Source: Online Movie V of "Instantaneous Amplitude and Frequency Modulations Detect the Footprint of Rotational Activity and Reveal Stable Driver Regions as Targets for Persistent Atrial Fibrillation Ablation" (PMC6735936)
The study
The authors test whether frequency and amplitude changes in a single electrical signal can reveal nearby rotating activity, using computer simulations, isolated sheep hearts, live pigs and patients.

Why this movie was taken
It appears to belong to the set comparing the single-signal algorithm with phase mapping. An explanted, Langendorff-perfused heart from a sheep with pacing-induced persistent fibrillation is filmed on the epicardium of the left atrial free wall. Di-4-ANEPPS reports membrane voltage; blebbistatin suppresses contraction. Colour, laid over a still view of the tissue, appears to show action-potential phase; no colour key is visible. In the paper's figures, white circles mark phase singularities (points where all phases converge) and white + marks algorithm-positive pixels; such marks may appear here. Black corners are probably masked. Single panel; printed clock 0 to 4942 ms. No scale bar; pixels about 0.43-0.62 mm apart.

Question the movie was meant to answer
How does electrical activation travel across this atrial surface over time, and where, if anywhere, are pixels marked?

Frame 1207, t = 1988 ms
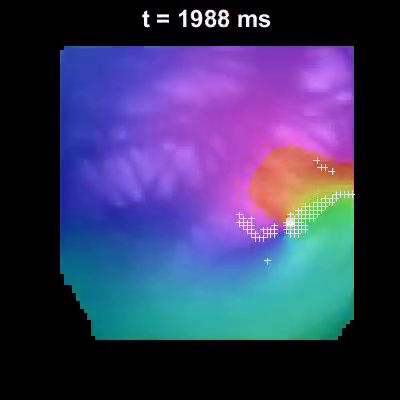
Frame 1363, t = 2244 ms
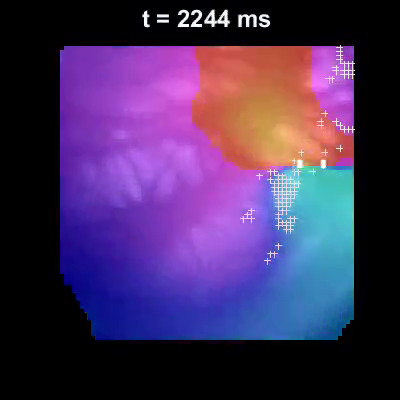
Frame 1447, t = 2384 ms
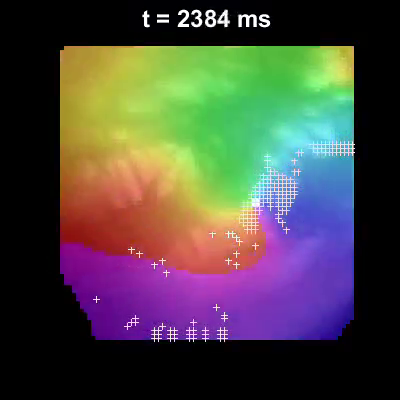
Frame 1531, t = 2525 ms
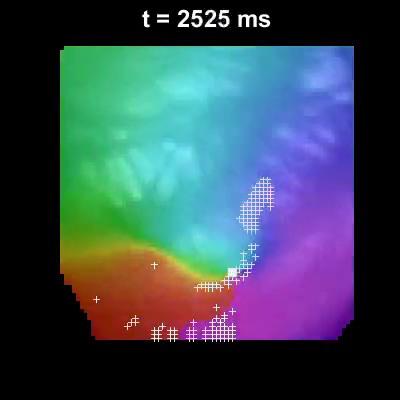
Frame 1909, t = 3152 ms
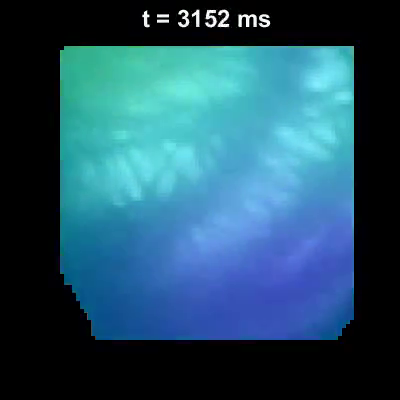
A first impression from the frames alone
Isolated flags trace a future line of block and the pivot's landing site before either exists. By 2384 ms a sparse oblique chain of + marks lies in the lower sheet, in smoothly graded tissue away from the pivot. By 2525-2541 ms phases crowd steeply along a roughly parallel line a few millimetres or less away. The counterclockwise pivot leaps about 8-12 mm to that line's far end, beside the same isolated marks. The flags therefore precede a new conduction disturbance by roughly 140-155 ms, more than one cycle. Either these myocytes already had beat-to-beat changes in interval or amplitude that later became block, or the analysis window includes later beats. Only the first would make the single-signal method an early sign of where a wave will fail.

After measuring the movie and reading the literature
"Early warning" marks are probably back-dated
Five small marks appear on a fibrillating sheep atrium about two beats before the wave crowds and its pivot briefly jumps nearby, but the published marking rule uses later beats, so the marks do not show that the trouble was foreseeable.

During fibrillation in this sheep atrium a wave pivots near the right of the field and sweeps the lower sheet roughly every 110-125 ms. The first reader saw isolated marks in that sheet, then crowded phases and a jump of the pivot to the same place, and asked whether the tissue had signalled its own failure.

The deciding test, rerunning the detector on past samples only, cannot be done from a phase movie, and I could not reproduce the rule from phase-derived intervals.

The sequence is there, once. Five of five isolated flags switch on at 2286-2294 ms, about two beats before crowding. The nearby phase gradient rises from under 0.2 to 0.39-0.59 cycles/mm by 2541 ms, 0.9-1.6 mm from the flags. The leap is a new pair of singularities at 2533 ms, one of which cancels the old pivot; the survivor is back to the right by 2566 ms. The alignment is unremarkable: 12.7% of 1,620 shifted copies of the chain do as well.

The likely source of the lead is the detector. It asks for several beats of rising frequency, with falling amplitude reaching a threshold scaled to the whole recording. Fig 2A colours the interval from the start of that ramp, before amplitude has fallen. In the chain, marks begin just after one activation and in four of five pixels end just after another, two beats later, as a 74-91 ms beat begins. None of the five had four cycles of rising frequency before onset, and none had two flagged cycles fast enough for the alternative rule. It follows, by inference, that these marks needed beats up to about 2501-2509 ms, when crowding had begun.

Some measurements do not help. None of the five shows a clean four-cycle rise forwards either, and a movie-wide count of shortening runs (110 of 771 before onset, 89 of 771 across the flag) does not favour back-dating, though its windows were unequal. Flags are not generally early: 512 of 984 had a singularity nearby already. Where none was nearby, one followed in 66% here, 62% in s007 and 30% in s006, against 8%, 23% and 7% at random. Real foresight and a look-ahead rule would both give this.

The paper shows early-starting intervals and flagged breakthroughs that become reentry, but not this episode. Online Figures I-IV and XVII were not opened. Spurious singularities on block lines are described elsewhere.

Conclusion: real marks and real crowding, with an apparent warning most probably produced by back-dating. A true early amplitude fall remains untested.

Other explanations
1. Genuine early change in amplitude or interval that a causal detector could catch (about 10%). For: flags with no singularity nearby in the prior 300 ms gain one in the next 300 ms more often than random pixels in 3 of 3 movies measured. Against: a look-ahead rule predicts the same, and 5 of 5 chain pixels lack a four-cycle frequency rise before onset. Untested: amplitude.
2. Chance or noisy scatter of flags (about 5% as sole cause; likely contributes to the alignment). For: shift test 12.7%, 3 of 5 versus 33%, many flags along the bottom edge. Against: 5 of 5 switch on within one sampled step or so and in the same beat.
3. Spurious singularity on a block line: plausible for the leap (pair at 2533 ms, return by 2566 ms). It does not explain the flags, which the paper computes per pixel from amplitude and activation time.
4. Compression or splicing: unlikely. Marks sit on a regular 3.88-px grid and persist over many frames.

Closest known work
PMC6735936 (opened; nearest): same algorithm and movie. It shows flagged intervals that start before the singularity (Fig 2A) and before reentry (Fig 4C). It does not describe this episode. Nothing biological is left as new; what remains is the caution that flag onsets cannot be read as real-time warnings.
PMC13705599 (opened, passages): functional block lines give spurious phase singularities attached to wavefront ends, resembling the brief singularity on the crowded line. Its data are simulations, rat ventricular fibrillation and a clinical tachycardia map; the passages read contain no single-signal flags.
PMC6251188 (not opened, search abstract only): locations of new wavefronts in optically mapped canine atrial fibrillation.
PMC7607254 (not opened, search abstract only): altered action-potential morphology is both predictive and consequent of arrhythmia.

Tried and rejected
- Forecasting test, flags with no singularity within 2 mm in the prior 300 ms: gained one in the next 300 ms in 66% of 472 (sparse 57% of 164) versus 8% of random pixels in the main movie; s007 62% of 1,746 (sparse 45% of 496) versus 23%; s006 30% of 1,209 (sparse 29% of 254) versus 7%. So 34%, 38% and 70% of such flags were not followed. Pixels in a cluster are not independent. A look-ahead rule predicts enrichment, so this does not separate the readings.
- Flags are not generally early: in the main movie 512 of 984 already had a singularity within 2 mm in the prior 300 ms, and the median lag from onset to closest singularity was 12 ms, 10th-90th percentile -256 to 389 ms. The chain's 243-269 ms range is not typical.
- Movie-wide shortening-run test: did not support back-dating (110 of 771 before onset, 89 of 771 across the flag); windows unequal and sampling coarse.
- Beat-locking: moderate, R 0.49 for onset and 0.68 for offset.
- Bottom-edge flags: some follow a frequency rise (131, 113, 108 ms before onset), so they may be less back-dated.
- Two scripts gave no output and one had a syntax error.

